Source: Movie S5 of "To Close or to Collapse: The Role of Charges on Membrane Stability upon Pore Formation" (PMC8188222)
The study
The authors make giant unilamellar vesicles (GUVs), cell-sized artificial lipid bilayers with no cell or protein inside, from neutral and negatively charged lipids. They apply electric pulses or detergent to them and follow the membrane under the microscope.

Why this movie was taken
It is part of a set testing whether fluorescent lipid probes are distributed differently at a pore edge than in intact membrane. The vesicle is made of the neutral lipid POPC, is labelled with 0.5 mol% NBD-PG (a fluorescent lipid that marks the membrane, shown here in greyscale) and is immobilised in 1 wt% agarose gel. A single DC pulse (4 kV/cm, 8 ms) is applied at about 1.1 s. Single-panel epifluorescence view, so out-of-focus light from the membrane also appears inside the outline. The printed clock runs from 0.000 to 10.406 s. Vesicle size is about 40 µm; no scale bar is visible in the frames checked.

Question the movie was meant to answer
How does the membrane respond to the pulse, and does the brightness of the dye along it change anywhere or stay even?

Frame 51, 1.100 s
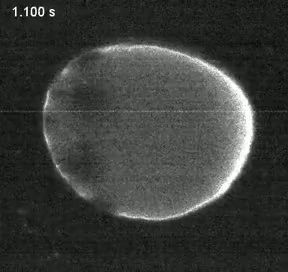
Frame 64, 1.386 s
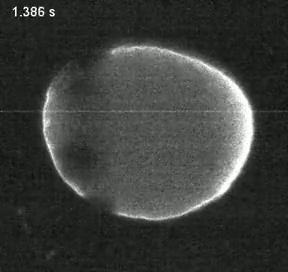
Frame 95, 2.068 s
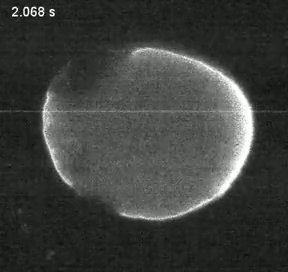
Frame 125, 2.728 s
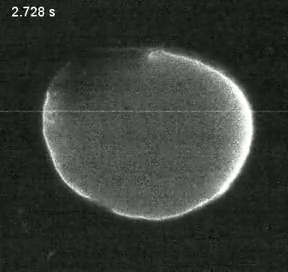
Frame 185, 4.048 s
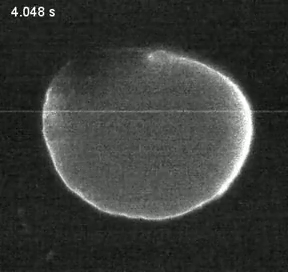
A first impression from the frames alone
A bright NBD-PG crescent appears opposite the holes within one frame and outlasts both of them. Between frames 50 and 51 (22 ms) the intact pole brightens strongly, the cap side loses nearly half its signal and the total stays almost constant. Diffusion is too slow to move label that far. Drift of the anionic dye in 8 ms is estimated to give only some 20%. The remainder could be membrane swept away from the perforated pole and folded, electro-osmotic flow dragging a leaflet, or a brightness change of NBD in packed or wrinkled membrane. The crescent fades over about 10 s but also shortens, whereas plain spreading would widen it. Label moved across the whole vesicle is a larger effect than the rim sorting the movie was designed to test.

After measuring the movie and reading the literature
Pulsed vesicle brightens opposite its holes
In the one gel-held vesicle filmed, an electric pulse that tore holes in one side made the opposite side brighten by at least 70% within 22 milliseconds, too much for dye drifting along the membrane, so it is probably displaced membrane piled up there, although its folds were seen only late and what moved it was not tested.

First, what is untested: no confocal section, neutral dye, FRAP or reversed polarity was available, so neither folding at onset nor the driving force is shown. The case is one vesicle and one pulse.

A gel-held neutral vesicle opens holes on its left and brightens at the opposite pole. Between frames 50 and 51 the right rim rises to 1.68 times its former value, against noise of about 3.5%. The left half loses 30%, the right gains 26%, and the total changes by 2%. The cap is clipped, so its gain is a lower limit and the balance approximate.

Dye sliding along smooth bilayer cannot explain the onset. Simulated drift gives 3-10% at the pole, spread broadly; the excess is at least 70%, confined within about 45°. Both edges shift about 2 px toward the crescent, which fits a push, though brightness change biases this measurement.

The fading is less decisive. Width falls from 72° to 38°, where diffusion at 5 µm2/s should slightly widen it. But the flanks sag late; correcting by hand gives about 54°, so narrowing remains but is smaller. Late on, the cap resolves into static beads, about 2.5 times rougher than the remaining rim, as folded or blebbed membrane would look. Early texture is hidden by clipping. Membrane packed against the gel wall and partly paid back is the best reading, about 65%. Against pay-out, the right half lost about 297 thousand units by frames 420-430 while the left regained 132.

Repeats are limited. Of five other movies one clearly shows a cap opposite the pore: Movie S4, a free charged vesicle with a rhodamine lipid, but it grows over seconds after a 150 µs pulse and may be another process. Movie S2 rises 38% while contracting. Two detergent movies show none by eye. In the paper's stills of this same gel experiment, Figure S5, 2 of 5 vesicles show it, both charged; neutral A and C do not clearly. Among neutral gel vesicles it is therefore 1 of 3.

The paper uses Figure S5 and Movie S5 to say that dye does not collect at the pore rim, which this does not contradict. The far-pole brightness is pictured but not mentioned. The related gel-method paper, PMC4853705, does not describe it in the passages I read. Polarised membrane loss in pulsed vesicles is known to me only from memory. What is left as new is the timing, size, shape and decay in one vesicle.

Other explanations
1) Electrophoretic drift of the anionic dye as main cause: about 4%. Simulation for an intact insulating sphere gives +3 to +10% at the pole (D 3-10 µm2/s), broad, against at least +70% in a cap. Field changes after poration were not modelled.
2) Diffusion: excluded for onset (about 0.7 µm in 22 ms). For the decay it is disfavoured, not excluded: D = 5 would take 68° to 72°, D = 2 to 64°; observed about 40°, or about 54° after baseline correction.
3) Electro-osmotic or hydrodynamic drag of a leaflet or of smooth membrane, without folding: about 20%. Fits the shift toward the crescent; late beads argue for folds but do not show folds at onset. It could also be the force behind the best explanation.
4) NBD brightness change in packed membrane: about 6%. Does not explain the matched loss; a rhodamine label shows caps too. May contribute.
5) Focus, display or splice artefact: about 3% for onset; background stable at 33-34. Focus does drift later (bottom rim peak 158 to 108) and affects the decay figures.

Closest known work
PMC8188222 (source, opened): nearest. Fig. S5B and D picture a far-pole bright region in two charged vesicles, uncommented. What is left as new: its timing (within one frame), size (at least +70%), cap shape, decay and late beads, in one neutral vesicle.
PMC4853705 (opened, keyword passages): same group's agarose gel method; macropores from 3 kV/cm, 150 µs reseal in gel; no far-pole brightening in the passages read.
PMC10919074 (opened, keyword passages): asymmetric charged vesicles put excess area into tubes or buds; no far-pole crescent in the passages read.
PMC9986866 (abstract opening only): true electrophoresis of charged fluorophores in supported bilayers; different geometry.
From memory, not opened: Portet and Tekle and colleagues on polarised membrane loss in electropulsed vesicles; searches did not return them.

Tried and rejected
Dye drift (simulated, at least 7-fold too small). Plain diffusion for fading (disfavoured; the margin shrinks after baseline correction). Splice or repeated frames (none). Late excess-versus-deficit balance not used as support: deficit stayed at 58-86 thousand while excess fell from 72 to 14, so late on it does not balance; rim indentation and focus blur inflate the deficit. The inner-band peak and half-width after frame 360 were dropped, because another feature beyond the crescent exceeds it; profile values at the crescent were used. Dye charge contrast: Fig. S5 calls DPPE-Rh positive, but lissamine rhodamine PE is generally regarded as net negative (established knowledge), so it settles nothing. Corrected from my first draft: both edges shift the same way, not outward; D and F count as one vesicle.

